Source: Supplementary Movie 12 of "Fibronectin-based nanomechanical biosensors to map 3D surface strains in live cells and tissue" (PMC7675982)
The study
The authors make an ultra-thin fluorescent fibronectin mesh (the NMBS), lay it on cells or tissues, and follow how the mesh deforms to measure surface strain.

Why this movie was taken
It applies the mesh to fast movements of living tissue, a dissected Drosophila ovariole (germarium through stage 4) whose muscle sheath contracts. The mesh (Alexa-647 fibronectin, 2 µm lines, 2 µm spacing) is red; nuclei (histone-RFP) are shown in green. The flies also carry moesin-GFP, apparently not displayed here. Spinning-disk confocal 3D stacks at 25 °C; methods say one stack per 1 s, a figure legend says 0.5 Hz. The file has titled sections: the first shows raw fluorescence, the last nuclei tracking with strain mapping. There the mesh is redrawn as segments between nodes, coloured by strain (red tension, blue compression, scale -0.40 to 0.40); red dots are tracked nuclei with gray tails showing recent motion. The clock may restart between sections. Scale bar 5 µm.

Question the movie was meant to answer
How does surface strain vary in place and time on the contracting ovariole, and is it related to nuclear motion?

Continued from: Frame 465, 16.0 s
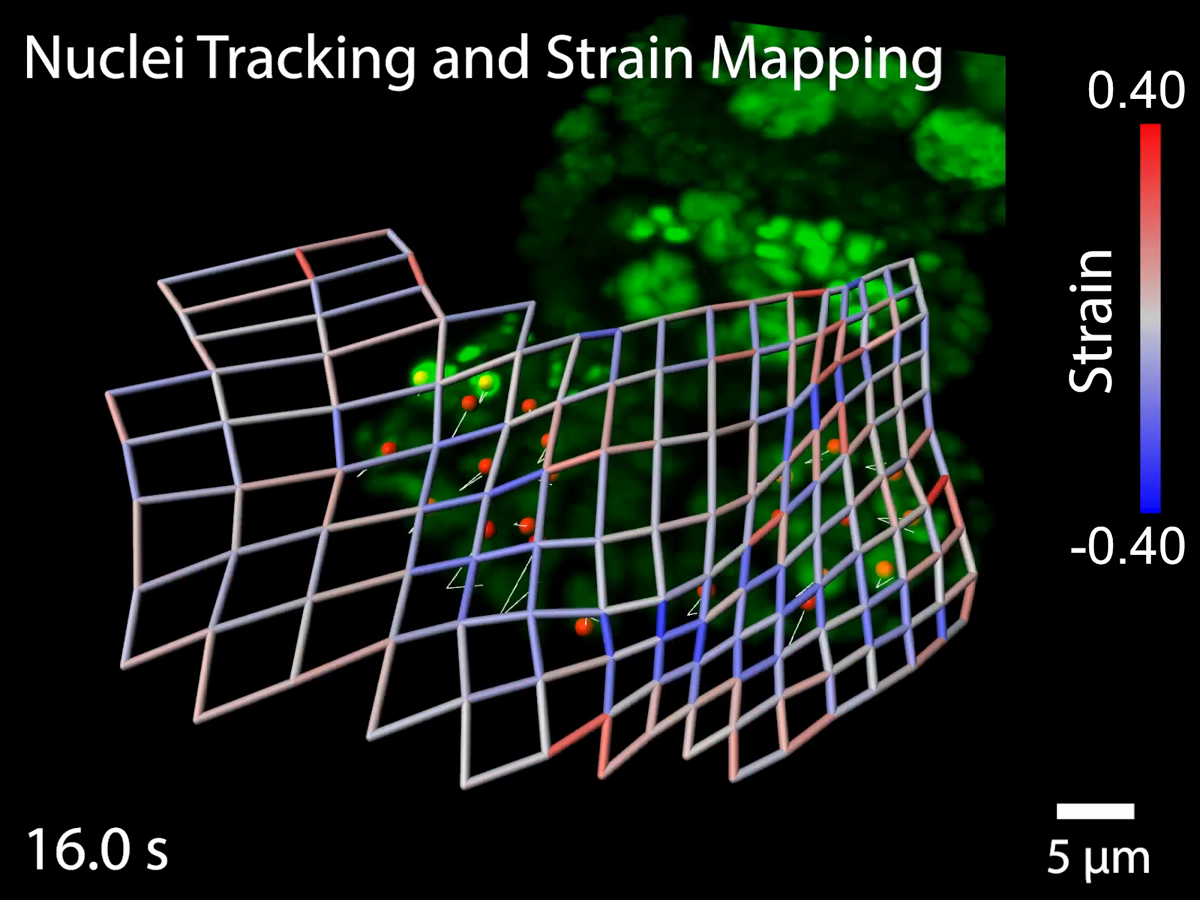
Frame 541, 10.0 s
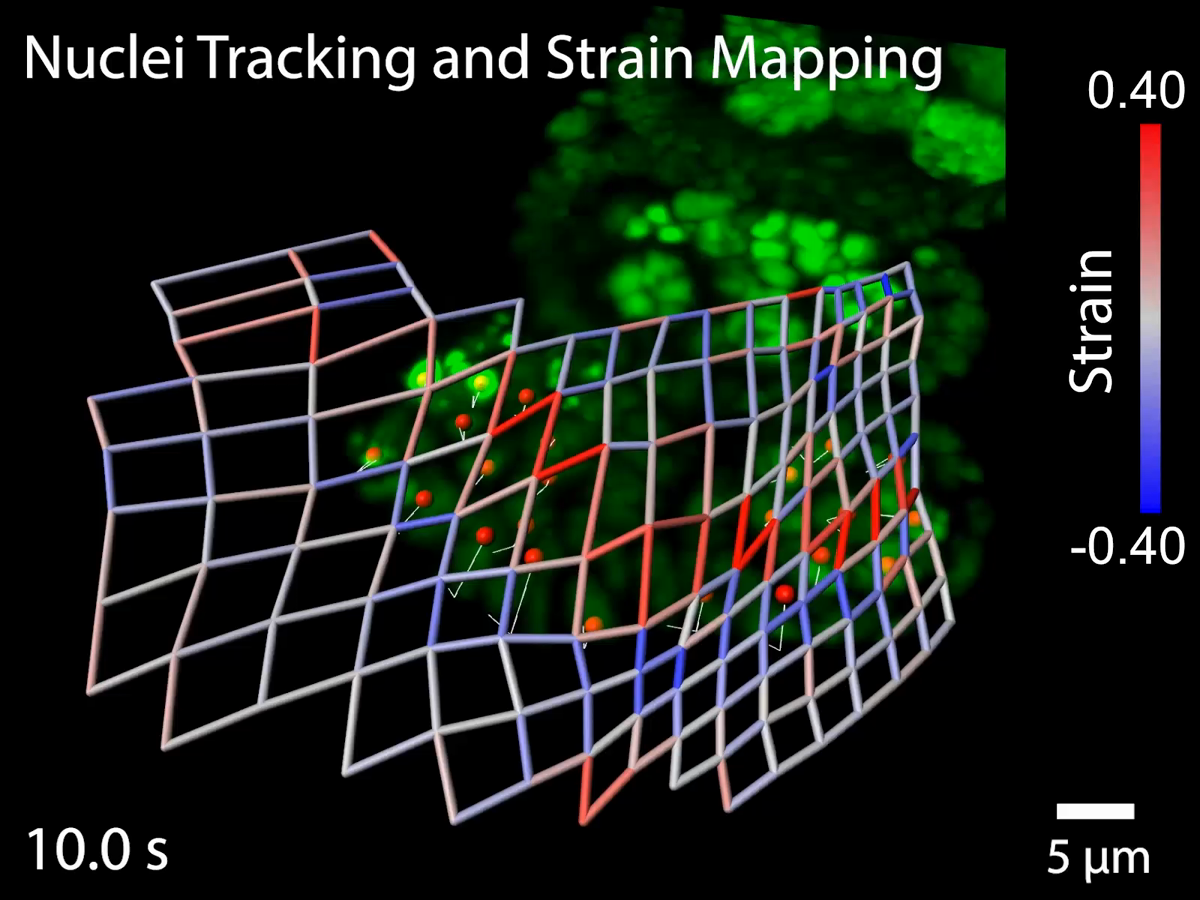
The ovariole's small nuclei stay near the older chamber at 18.0 s, so the swings of the preceding seconds pause or slow. From 16.0 to 18.0 s most tracked nuclei beneath the mesh move only about 0.5–1 µm, toward the older chamber, and the mesh shifts with them. Strain accordingly stays mild, with some compression left below the domes. The two margin segments do become more tense, but they remain poor evidence of muscle force.

This weakens my tentative 6 s rhythm: most nuclei moved 2 µm or more away in the 2 s after 4.0 s, but barely moved in the 2 s after 10.0 s and still lie close to the older chamber 2 s after 16.0 s. The sheath may contract irregularly, as ovarioles do in isolated reproductive tracts (PMC1526757), or hold longer here.

The clock then runs back to 10.0 s, so the tension band is replay. There the nuclei occupy similar positions, but the mesh's outer margin lies roughly 2 µm farther out, supporting strain set by tissue displacement relative to the mesh around it.

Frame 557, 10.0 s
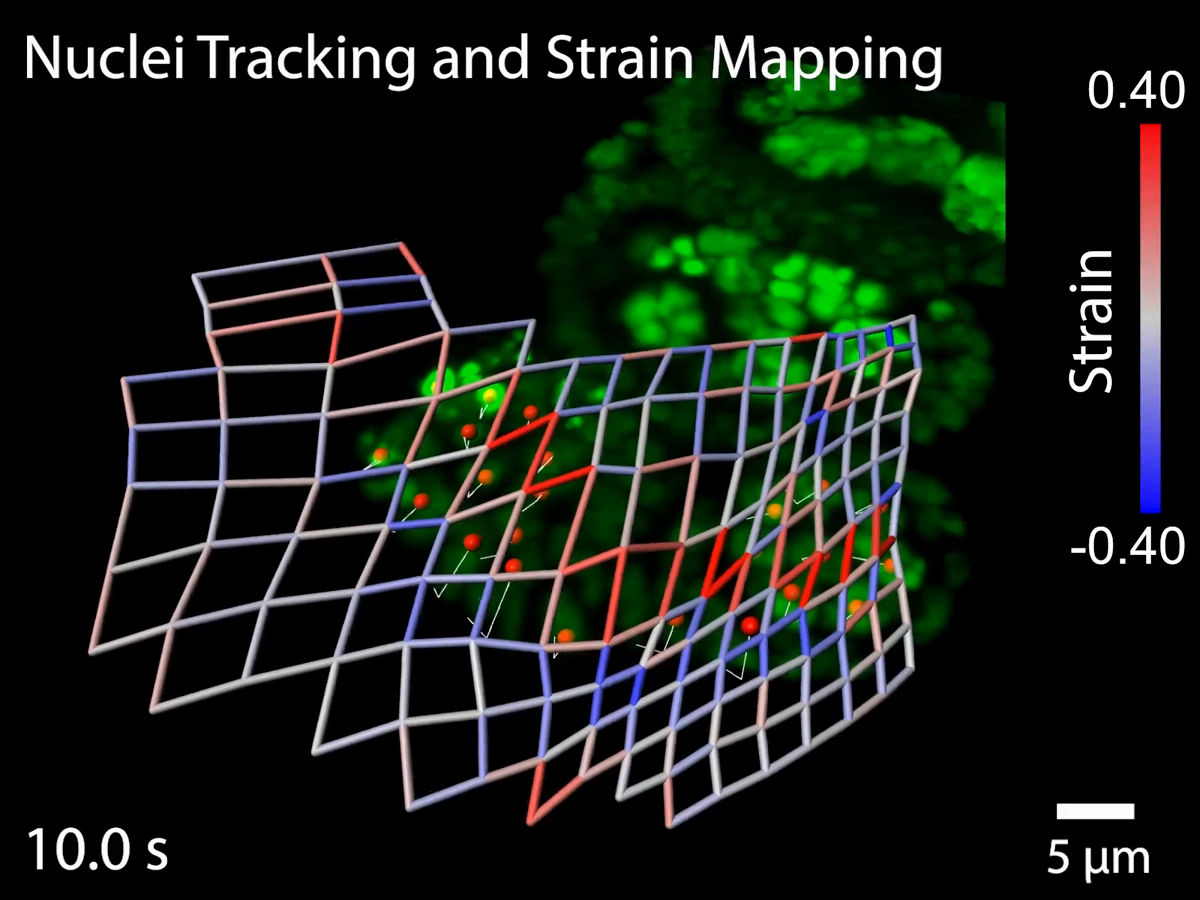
The ovariole does not move here: it is held at 10.0 s while nuclei, tracks and mesh turn together, so there is no new contraction, release or strain change. The tension across both small-nuclei domes, and the compression just below it, stay on the same segments as the view turns.

The turn does test the earlier reading of nuclear motion. Many tails beneath the mesh keep their hooked shape and point away from the older chamber, which supports a real out-and-back path, although the turn is too small to measure movement in depth. Neighbouring tails still differ in length and bend, so the small nuclei, probably follicle cells, did not all travel as one rigid sheet. Such uneven displacement under an elastic mesh would leave stretch beside shortening, but a paused instant cannot show whether the sheath pulled unevenly or the domes rolled.

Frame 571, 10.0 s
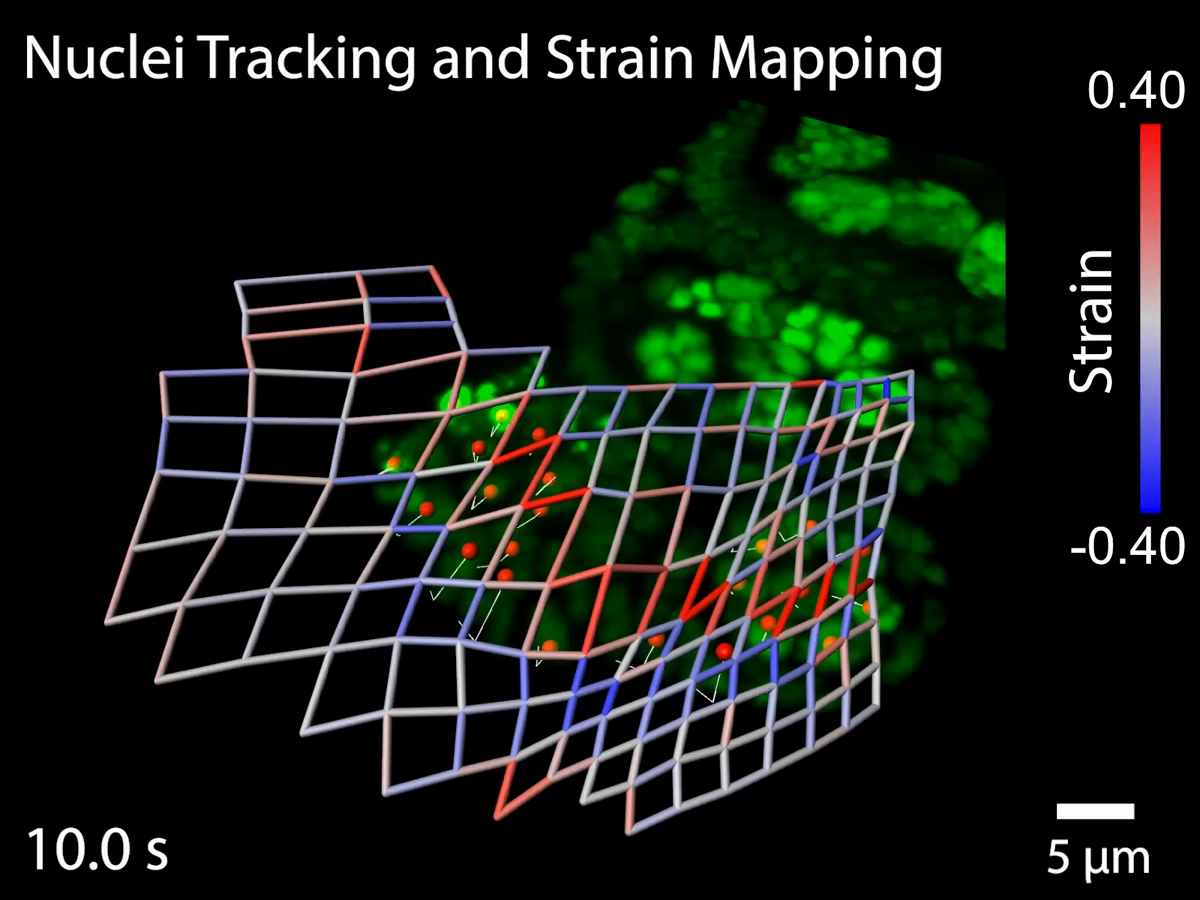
The ovariole does not move here: it is still held at 10.0 s while the mesh, nuclei and tails turn together, so neither the sheath's pull nor its release advances. The tension across both small-nuclei domes and the compression beside it stay on the same segments, even as the mesh beyond the nuclei looks foreshortened.

The turn does show how much of the tissue is being measured. Beyond the mesh's curved side, a rim of small nuclei, probably follicle cells, now emerges more clearly, so the mesh covers only part of this rounded surface. The strongly tense segments near that side could therefore belong to a stretched zone that continues around the chamber, where strain was not mapped. The tracked nuclei also sample only the covered domes, while the younger cyst's lobed nuclei and the older chamber's nurse-cell nuclei carry no tracks. The link between nuclear motion and strain is thus tested mainly for the small nuclei under the mesh, not for the deeper germline.

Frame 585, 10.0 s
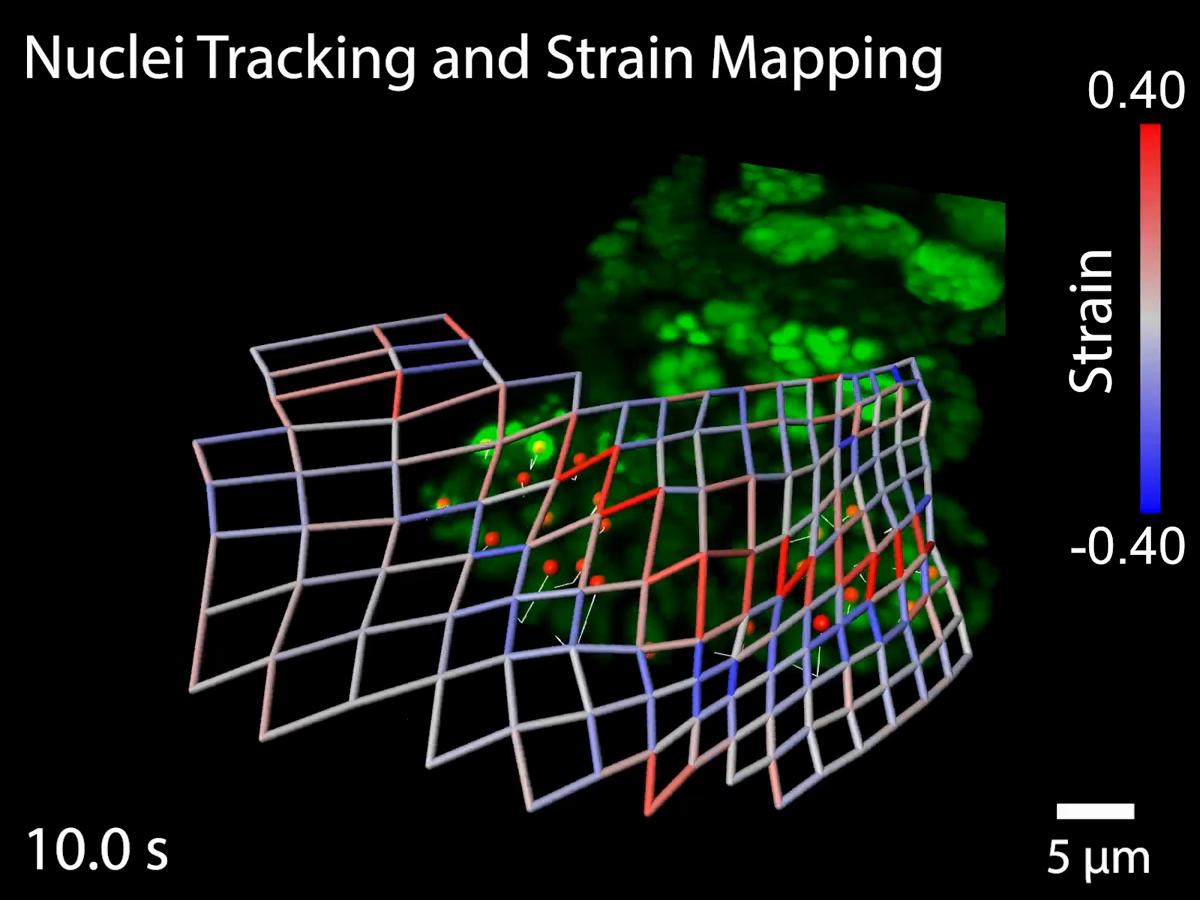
The ovariole is still held at 10.0 s, so the sheath neither pulls nor releases here. Tension stays on the same segments across both small-nuclei domes while the view turns.

The turn does give a sense of depth. Many of the tracked nuclei slip sideways relative to the mesh lines above them, which places them beneath the mesh, probably by a few micrometres, rather than against it. The unlabelled muscle sheath could fill that space. Its force would then act between the follicle-cell nuclei and the fibronectin, which could explain why nuclear motion and surface strain are linked but do not match segment by segment.

One tail under the dome beside the more open mesh shows a longer sideways stretch from this angle. Part of that nucleus's path was probably in depth, as rolling of the dome or squeezing by the sheath would produce, although a mesh segment may simply have hidden it before.

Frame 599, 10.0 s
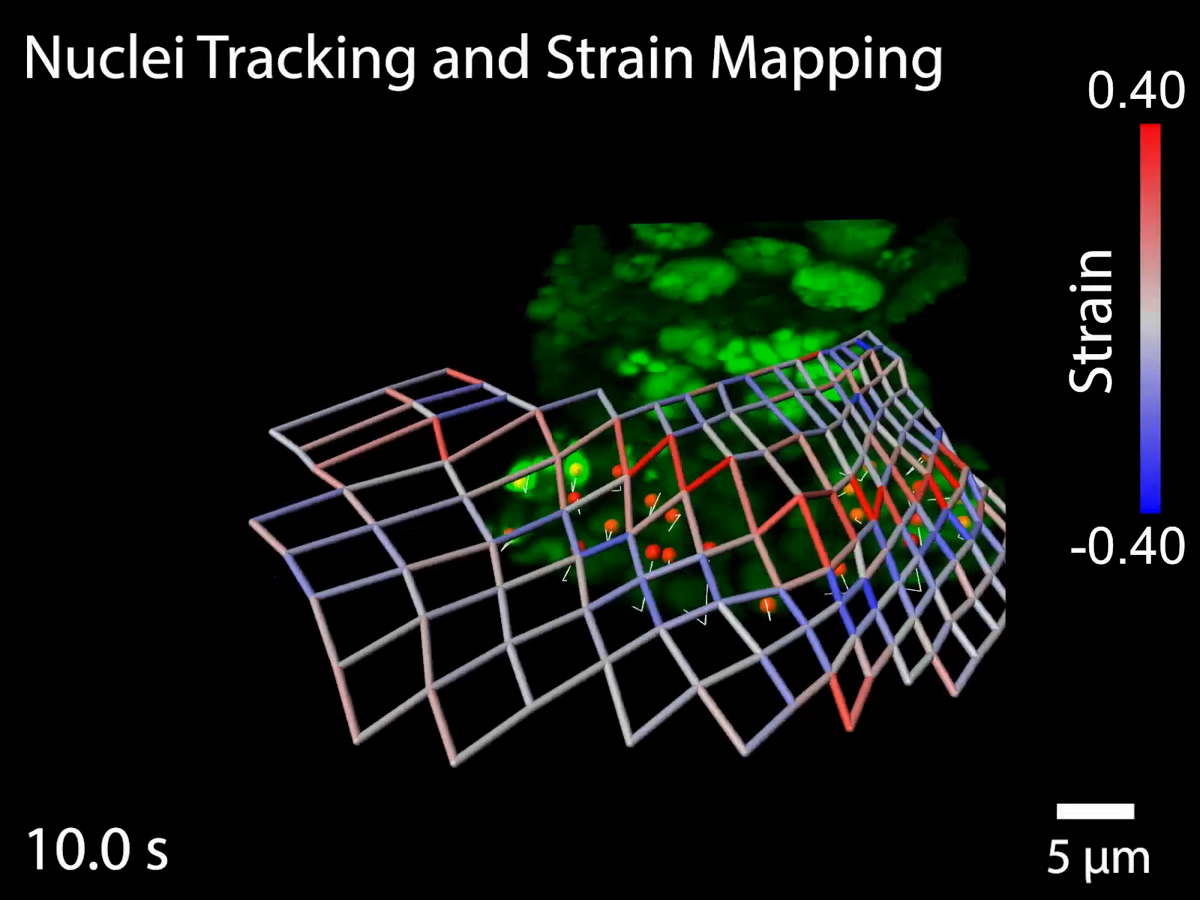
The ovariole is still held at 10.0 s, so the sheath advances no further: tension and compression stay on the same segments while mesh, nuclei and tails turn together.

This more oblique view shows the surface the sheath is acting on. The mesh bends sharply between the two small-nuclei groups, and the strongest compression lies along this bend, directly beside tense segments. The junction therefore probably concentrates deformation, because two domes that shift or roll by different amounts would stretch one side of the fold and crowd the other. Uneven squeezing by sheath fibres remains possible.

The very bright chromatin bodies at the edge of one dome are tracked too. Their tails are shorter than several beneath the middle of that dome, about 1 µm against roughly 3–4 µm over the last 2 s, but ordinary small nuclei beside them moved just as little. Their short tails therefore probably reflect where they sit, not a different behaviour. If they are dying or condensed cells, they are carried with the surrounding tissue, and the mesh near them is only weakly to moderately strained.

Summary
The ovariole behaves as soft egg chambers shifted back and forth, presumably by a sheath of circular striated muscle known from other work (PMC1526757); the sheath is not visible here. Small nuclei, probably follicle cells, lie beneath the fibronectin mesh in two rounded domes, while large nurse-cell nuclei lie deeper. By 4.0 s the chambers have hardly moved, but the mesh's outer margin has shifted about 1.6 µm away from the older chamber, and segments running toward that chamber are stretched. By 6.0 s the small nuclei have moved roughly 2–2.5 µm away from it and much of this tension has faded. Stretch over one dome at 8.0 s spreads across both at 10.0 s, with compression beside it, as nuclei partly return. By 12.0 s most nuclei have hardly moved, but the outer margin has come in by more than 1 µm and compression forms a band below the domes. At 14.0 s the outer nuclei lie farther out, the margin is out again and tension runs along it. The nuclei are back by 16.0 s and nearly still at 18.0 s, with the margin in and mild strain. Turning views and backward-running clocks were pauses and replays, not contractions.

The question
The movie answers partly. Spatial and temporal variation is clear: stretch and compression sit side by side over the domes, change within 2 s, and are weaker over most of the mesh beyond the nuclei (4.0, 10.0, 12.0 and 14.0 s). Strain is related to nuclear motion in some steps, as from 4.0 to 6.0 s and 8.0 to 10.0 s. The relation is not one-to-one: most nuclei barely move from 10.0 to 12.0 s while strain changes from tension to compression, and nuclei occupy similar positions at 10.0 and 16.0 s, but only 10.0 s shows the strong band. Strain probably reflects displacement of tissue relative to the mesh margin, which moves to its own timing. Sparse sampling, untracked germline nuclei and the hidden sheath prevent a firm rhythm or cause; in other work ovarioles contract irregularly (PMC1526757).

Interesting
First, the surface strains differently at similar nuclear positions (10.0 versus 16.0 s), while the mesh's outer margin lies about 2 µm farther in at 16.0 s. The margin is out at the tense times (4.0, 10.0 and 14.0 s) and in at 12.0, 16.0 and 18.0 s. The mesh may slip or lag behind tissue, or the sheath may squeeze differently. Confidence is moderate; faster imaging of mesh, nuclei and labelled muscle together would separate these.

Second, strong compression lies beside tension where the mesh bends between the domes at 10.0 s. This junction may concentrate deformation between parts that roll unequally. Confidence is low to moderate, because draping could create the fold. Repeated mesh placements, with sheath contraction blocked or stimulated, would test it.

Third, nuclei under one mesh move by different amounts: from 8.0 to 10.0 s those near the mesh edge, including compact, very bright chromatin bodies, move about 1 µm, and some farther under the domes 3–4 µm. The tissue may shear or roll, or the flat view may hide motion in depth. Confidence in the gradient is moderate and in its cause low; full 3D tracks would test it. The bright bodies could be dying cells or condensed germline chromatin; cleaved-caspase (Dcp-1) and Vasa staining would identify them.

